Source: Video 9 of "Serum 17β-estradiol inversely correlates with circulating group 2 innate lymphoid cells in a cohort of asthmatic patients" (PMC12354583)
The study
The authors compare control (CTL) and plcg2 knockdown (plcg2kd) HL60 cells, a human neutrophil-like line. They stimulate them with chemoattractants such as fMLP and image calcium, Ras activity, PIP3, actin and migration.

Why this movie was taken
It is one of two PIP3 movies, made with 10 nM or 0.1 nM fMLP. File order suggests 0.1 nM here, but the supplement's numbering is inconsistent, so the dose is unsure. Cells express PH-GFP (green), a biosensor that binds PIP3, and a plasma membrane marker (red). Top row, CTL; bottom row, plcg2kd. Columns, left to right: green, red, transmitted light, merge. fMLP is added at the beginning of the movie. The printed clocks run from 0 to about 3.08 min (top) and 3.06 min (bottom); 75 frames, so about 2.5 s apart. Scale bars 5 µm.

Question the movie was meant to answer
Where is the PIP3 biosensor relative to the membrane marker, does this change over time after fMLP, and do control and knockdown cells differ?

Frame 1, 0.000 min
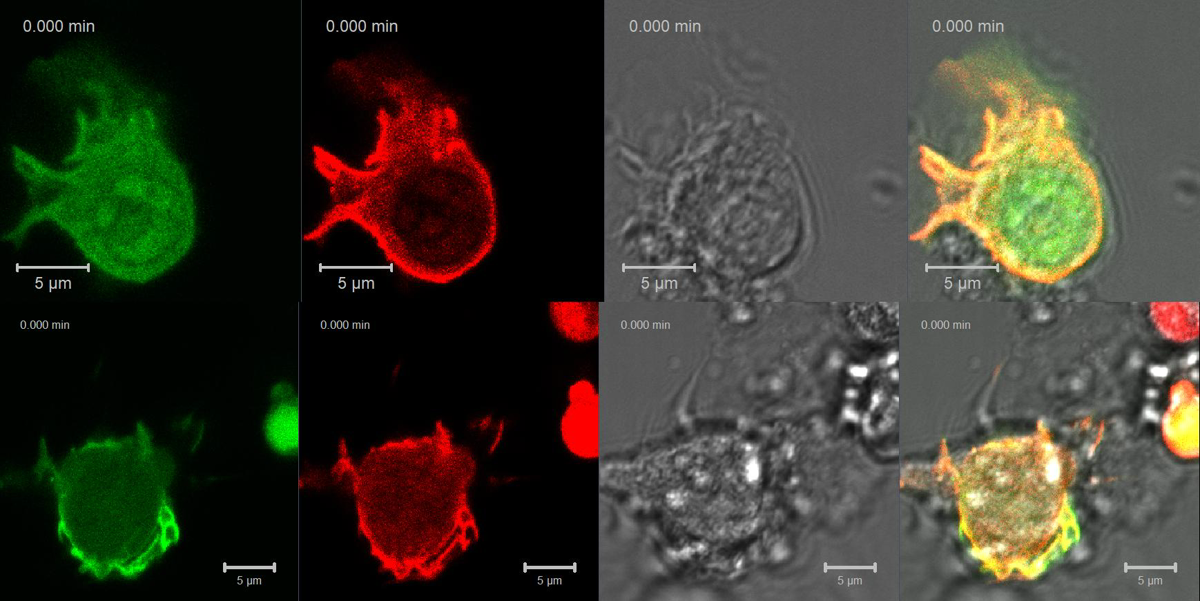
These neutrophil-like cells read fMLP through a Gi-coupled formyl peptide receptor. In neutrophils, released Gβγ, together with Ras, activates PI3Kγ, which converts PIP2 in the plasma membrane to PIP3. PTEN and SHIP phosphatases remove it. PIP3 recruits PH-domain proteins that promote Rac activation and actin-driven protrusion. PLCγ2 hydrolyses PIP2 to IP3 and diacylglycerol, feeding calcium and Ras regulation, so its knockdown could change how much PIP3 forms, where, and for how long. PH-GFP reports this by moving from cytosol to membrane, while the membrane marker controls for folds that simply pack more membrane into one place.

At time zero the control cell appears to have little PIP3 enrichment: PH-GFP fills the cytosol and nuclear region, whereas the membrane marker sharply outlines the cortex and the branched protrusions. The cell is already asymmetric, with a rounded body and projections on one side. The knockdown cell differs: PH-GFP is concentrated on ruffles and folds along one flank, and its cytosol is comparatively depleted. The marker labels these folds too, but PH-GFP outweighs it there, so local PIP3 is probably high, not just membrane. This suggests elevated basal PIP3, although a very early fMLP response or cell-to-cell variation could also explain it.

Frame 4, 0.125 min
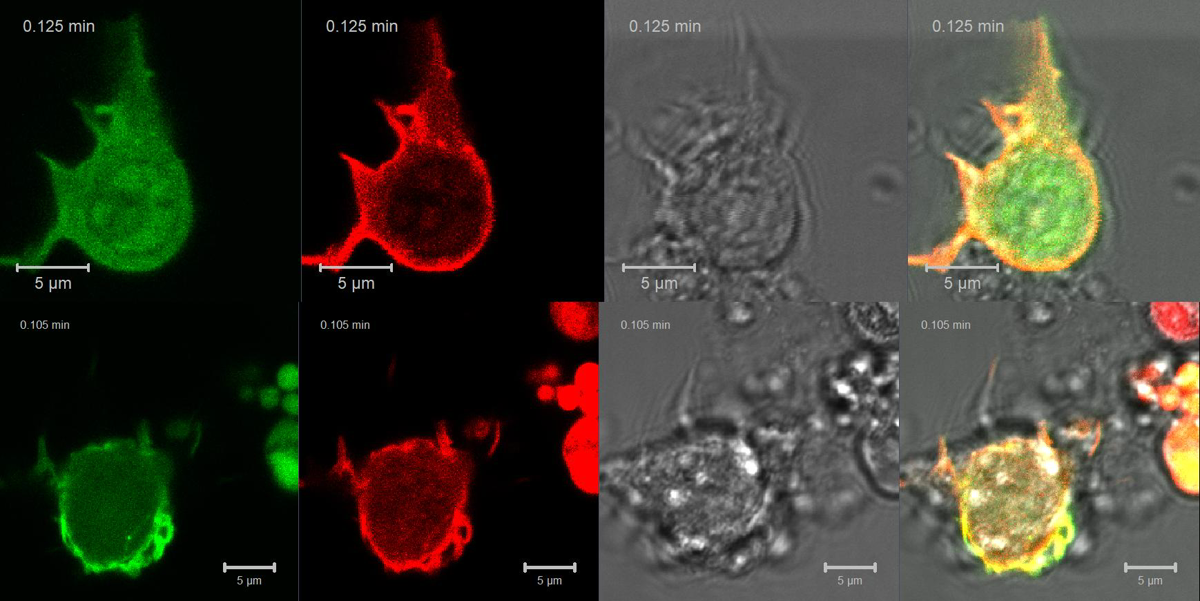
The control cell is reshaping its protrusions before any clear PIP3 response. Its broad upper sheet narrows into a long tapered process, the upper of its two side projections pulls back toward the body, and the lower one reaches further out. Actin assembly and contraction probably drive this, continuing asymmetry already present at time zero. PH-GFP still fills the cytosol and nuclear region with no clear cortical rim, while the membrane marker outlines the edges, so PIP3 has not visibly risen.

The knockdown cell keeps PH-GFP concentrated on its ruffled flank beyond what the marker shows, and its cytosol stays depleted. Its folds rearrange into a more compact loop, so the PIP3-rich region persists as the membrane remodels.

Brief scan disturbances in both recordings at about 2 s probably mark fMLP addition. If so, the knockdown pattern preceded the stimulus, favouring high basal PIP3 over the early-response explanation I offered before.

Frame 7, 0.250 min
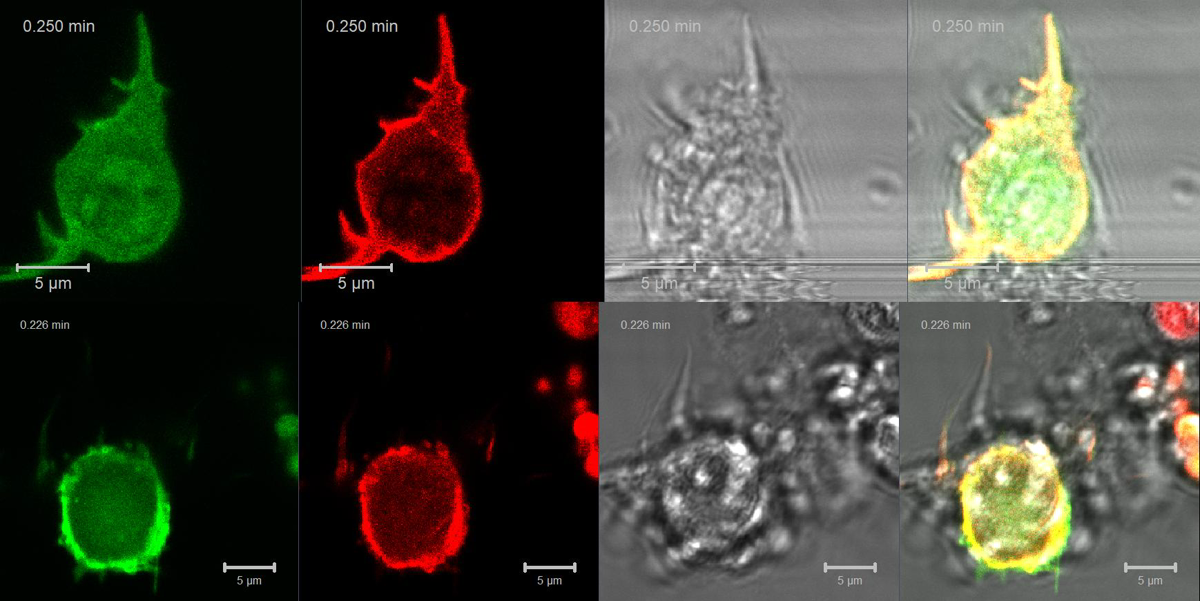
The knockdown cell shows a thick, nearly continuous PH-GFP rim with fine spikes along the lower edge, as the looped folds collapse against the body, but this is probably not PIP3 spreading. Its interior brightens by about 40% over the same frames, so the upper cortex gains nothing relative to it (about 1.35 times the interior before and after). Sensor moving from cytosol to membrane would dim the interior instead. Neighbouring cells also dim and shrink in both channels, so a changed optical section is the likelier cause. PIP3 still appears highest on the lower flank, where the sensor-to-marker ratio is about 1.6 times that of the upper edge.

The control cell still shows no PIP3 rise: PH-GFP remains in the cytosol and nuclear region. It keeps remodelling, drawing its side projections and the notch between them into a smoother flank, while its upper process thins and a spike sharpens beside the lower extension.

A larger transmitted-light disturbance strikes the control at 0.250 min, and shading shifts in the knockdown at 0.184 min, so my dating of fMLP addition to about 2 s is insecure; the control may only now be meeting it.

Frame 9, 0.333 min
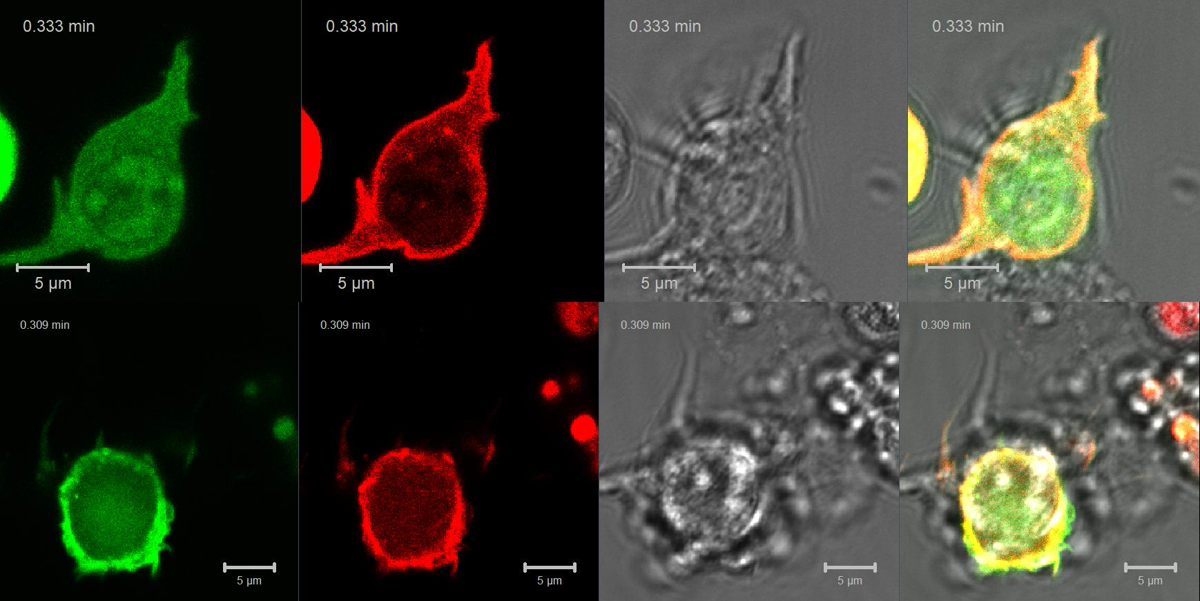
The control cell still has no detectable PIP3 response. PH-GFP stays spread through the cytosol and nuclear region, while the marker outlines a sharp cortex that the sensor does not match. Its surface is smoothing instead: small spikes on the upper flank disappear, the upper process tilts and shortens, and the base of the lower extension broadens. Local actin disassembly and cortical tension probably contribute, although a bright neighbour and new material entering after the 0.250 min disturbance suggest the field or focus moved. If that disturbance was fMLP addition, this cell has had only about 5 s of exposure. In the study's companion PIP3 movie, a control cell takes about 25 s to double its rim-to-interior ratio, so silence here does not mean non-response.

The knockdown cell holds its PIP3-rich cortex. The PH-GFP rim becomes somewhat thinner and more even, with fine folds and spikes extending along the lower flank. Its interior PH-GFP climbs to about 1.6 times the starting level while the marker's interior does not, and the marker rim is clearer all round. That fits a shifted optical section, or sensor released from membrane outside it, rather than more sensor leaving the cytosol; display saturation on the rim hides any further rise there.

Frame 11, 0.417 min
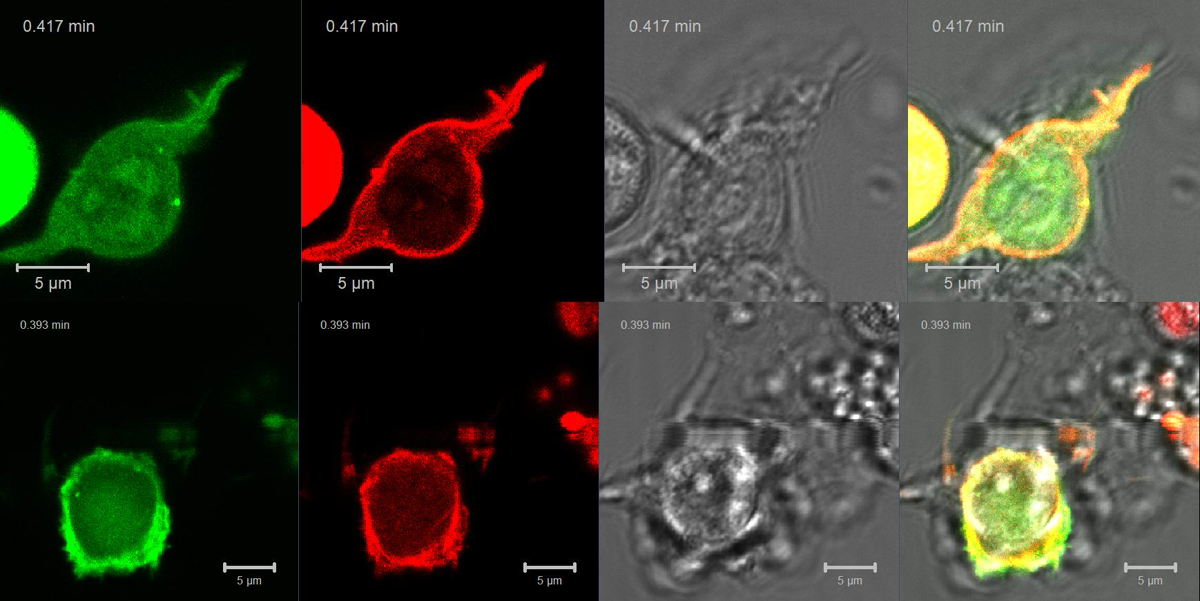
The control cell may be showing its first local PH-GFP enrichment, but still no cortex-wide PIP3 response. A faint patch beside the nucleus at the cell edge sharpens into a small bright spot, with a fainter one nearby, and the membrane marker shows no matching brightening. These could be tiny PIP3-rich membrane patches or vesicles, though sensor aggregates entering focus are equally possible. Elsewhere PH-GFP stays in the cytosol and nuclear region. The side spike beside the lower extension is absorbed into a smooth, broad base, while the upper process swings outward, thins and carries a small side branch, probably through continued actin turnover and cortical tension.

The knockdown cell keeps its PIP3-rich rim, now around an interior that stays about 1.6 times brighter in PH-GFP than at the start, so its cytosol is not being depleted further. The folds along its lower flank spread slightly, and the sensor-to-marker ratio remains higher there than at the upper edge. A slight scan disturbance displaces the thin folds above the cell at 0.393 min. It is a weak candidate for fMLP addition; if addition is only now, the knockdown rim is basal.

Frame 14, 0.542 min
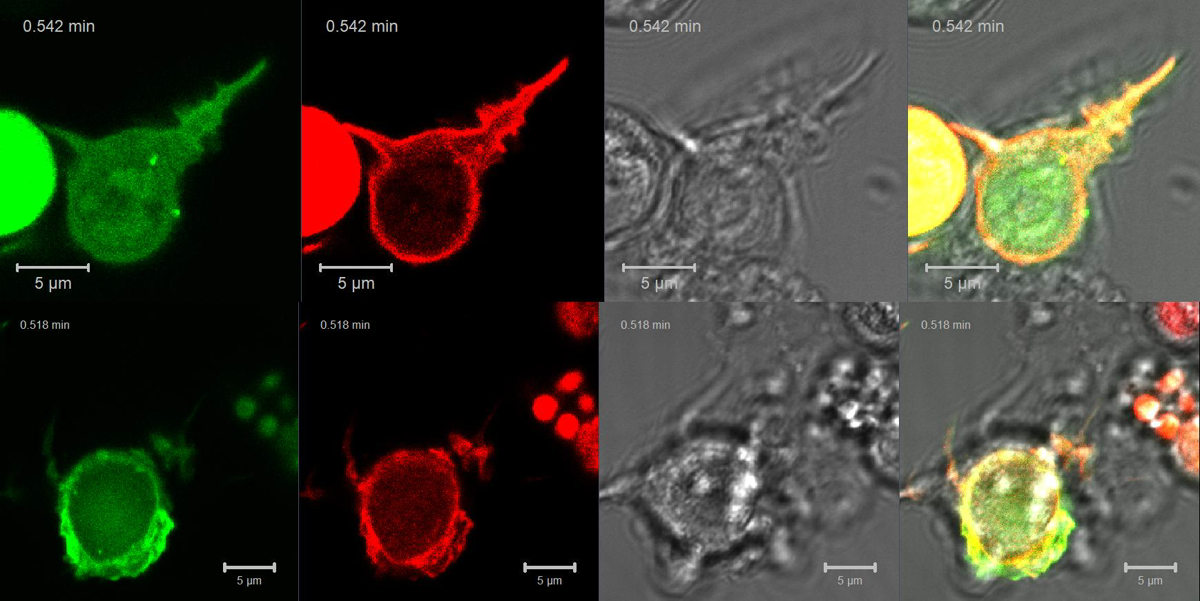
The control cell still has no cortex-wide PIP3 response: PH-GFP stays through the cytosol and nuclear region, with no rim to match the sharp membrane marker. The spot at the cell edge persists and the second brightens well inside the outline, without matching marker, so I now lean toward sensor-rich vesicles or aggregates rather than the start of a PIP3 response. The upper process widens near its base and grows short lateral spikes, probably by local actin assembly, yet PH-GFP is not enriched there beyond the marker. The lower extension disappears between 0.458 and 0.500 min, and a thin strand toward the neighbour appears by 0.542 min. Because the neighbour's profile widens too, a focus shift may explain much of this apparent rounding.

In the knockdown cell, the compact lower-flank folds open into a looser, lacy ruffle. The sensor-to-marker ratio there is about twice that of the upper edge, so PIP3 remains biased to this flank while the membrane remodels. The interior PH-GFP begins to dim but is still well above its starting level, and nearby granules sharpen, so focus is probably changing here as well.

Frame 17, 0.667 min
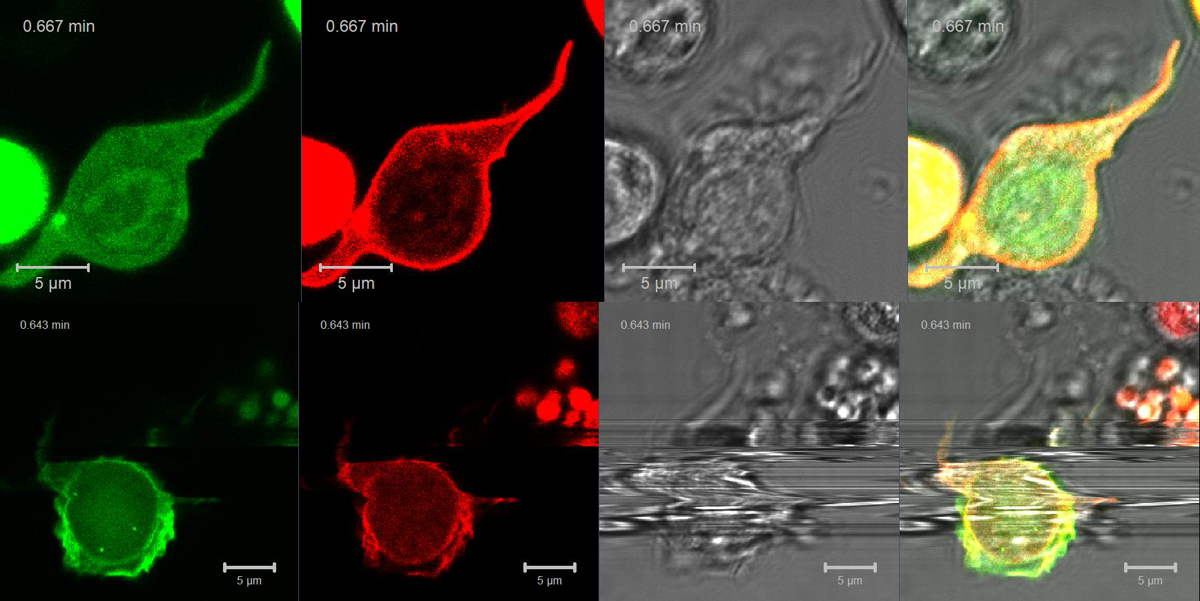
The control cell still shows no PIP3 response. PH-GFP remains in the cytosol and nuclear region, now with a faint nuclear outline, while the membrane marker alone traces a sharp cortex. The upper process loses its short lateral spikes and becomes a smooth, curved strand, and the strand toward the neighbour retracts to a stub and vanishes, probably through actin disassembly and cortical tension. A broad lower extension is back in continuity with the body as the neighbour's profile shrinks, so its earlier disappearance was probably a focus shift rather than retraction. Both PH-GFP spots fade and another appears at the base of this extension, which fits vesicles or aggregates crossing the focal plane.

The knockdown cell keeps its PIP3-rich rim, although its interior PH-GFP, while dimming, is still about a third above its starting level. Its lacy lower ruffle tightens into spiky folds where PH-GFP still stands out most against the marker. A marker-rich corner and a thin lateral spike appear abruptly during a strong scan disturbance at 0.643 min, so they may reflect displacement or refocusing rather than new protrusion.

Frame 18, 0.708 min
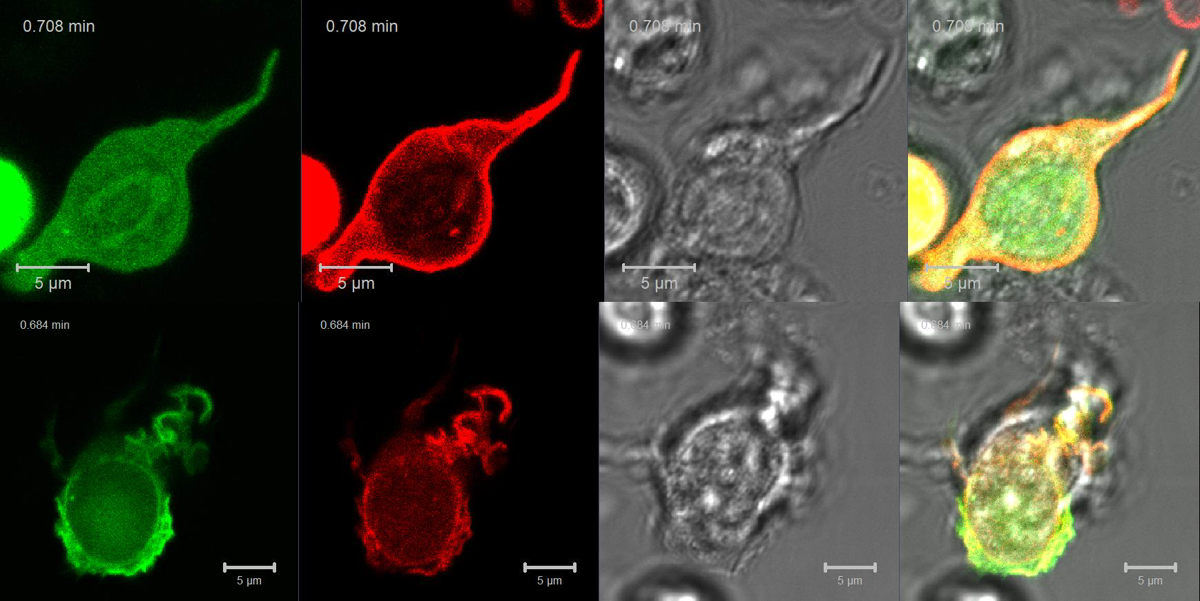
The control cell still makes no detectable PIP3 response: PH-GFP remains in the cytosol and around a clearer nuclear outline, with no rim to match the membrane marker. Its upper process straightens and stays, while the lower extension broadens into a blunt end. An internal marker-rich spot near the nucleus lacks matching PH-GFP, so it is probably an endomembrane vesicle or infolding without much PIP3.

The knockdown cell keeps PIP3 biased to its lower cortex, where the sensor-to-marker ratio is more than twice that of the opposite edge, though its interior PH-GFP is still brighter than at the start. Large curled folds now emerge from its upper flank, but the marker is strong there too, so stacked membrane explains much of their PH-GFP signal. They appear within one frame of the 0.643 min disturbance, as the granular neighbours vanish and other cells enter the view. Displacement or refocusing is therefore likelier than such rapid actin-driven growth. The lateral spike disappears as well, supporting my doubt that it was a new protrusion. The transmitted light also steps to a brighter level, so this is another candidate for fMLP addition; if so, everything seen earlier in this cell was basal.

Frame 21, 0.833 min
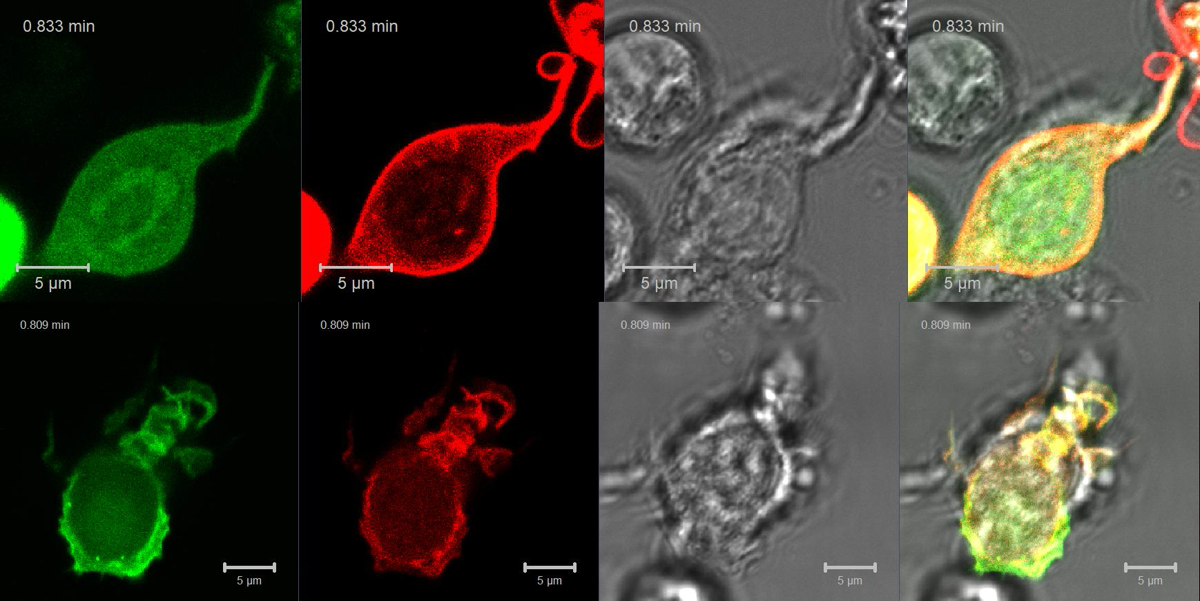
The control cell remodels without a detectable PIP3 response. Its lower extension shortens over successive frames and merges into a tapered base, while the upper process bends and puts out a small spike that soon shortens. Local actin turnover and cortical tension probably drive this, though slight focus drift could contribute. PH-GFP remains in the cytosol and around the nucleus, without a rim matching the marker. A neighbour with looped membrane reaches the process tip; whether they touch or merely overlap is unclear.

The knockdown cell builds its upper folds into a thicker, stacked ruffle with a broader flap. This is more gradual than the folds' abrupt appearance, favouring real membrane remodelling now, although focus drift remains possible. The marker rises with PH-GFP there, so the ruffle does not by itself show new PIP3. At the opposite, lower cortex, the sensor-to-marker ratio is still more than twice that of the upper edge, with small bright puncta along the rim, so PIP3 remains biased toward that pole. The interior PH-GFP dims gradually but has not yet returned to its starting level.

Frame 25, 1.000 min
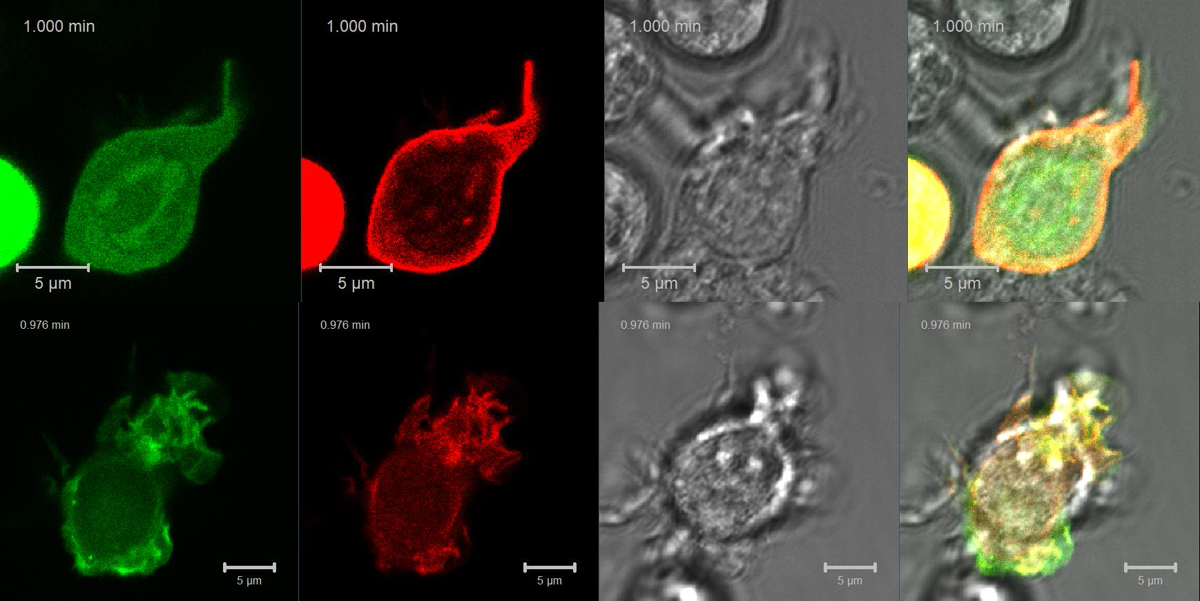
The control cell rounds up without a detectable PIP3 response. Its tapered base draws in to a blunt corner, and the upper process shortens and swings upright, probably through cortical tension and actin turnover. The looped neighbour leaves by 0.917 min while the process stays with this cell, so any contact was not firm. From 0.958 min, faint marker-positive folds appear along the upper flank, perhaps new ruffles or existing ones entering focus. PH-GFP barely labels them and remains in the cytosol and around the nucleus, with no rim to match the marker; the thin process is likewise marker-rich but sensor-poor.

The knockdown cell opens its stacked upper ruffle into a lacy, branched array over several frames, supporting active membrane remodelling. Both signals follow these folds, so packed membrane still explains much of the PH-GFP there. The lower rim becomes patchier and gathers into folds, but PH-GFP still exceeds the marker. PIP3 therefore remains high at that pole, though less evenly distributed; focus could contribute.

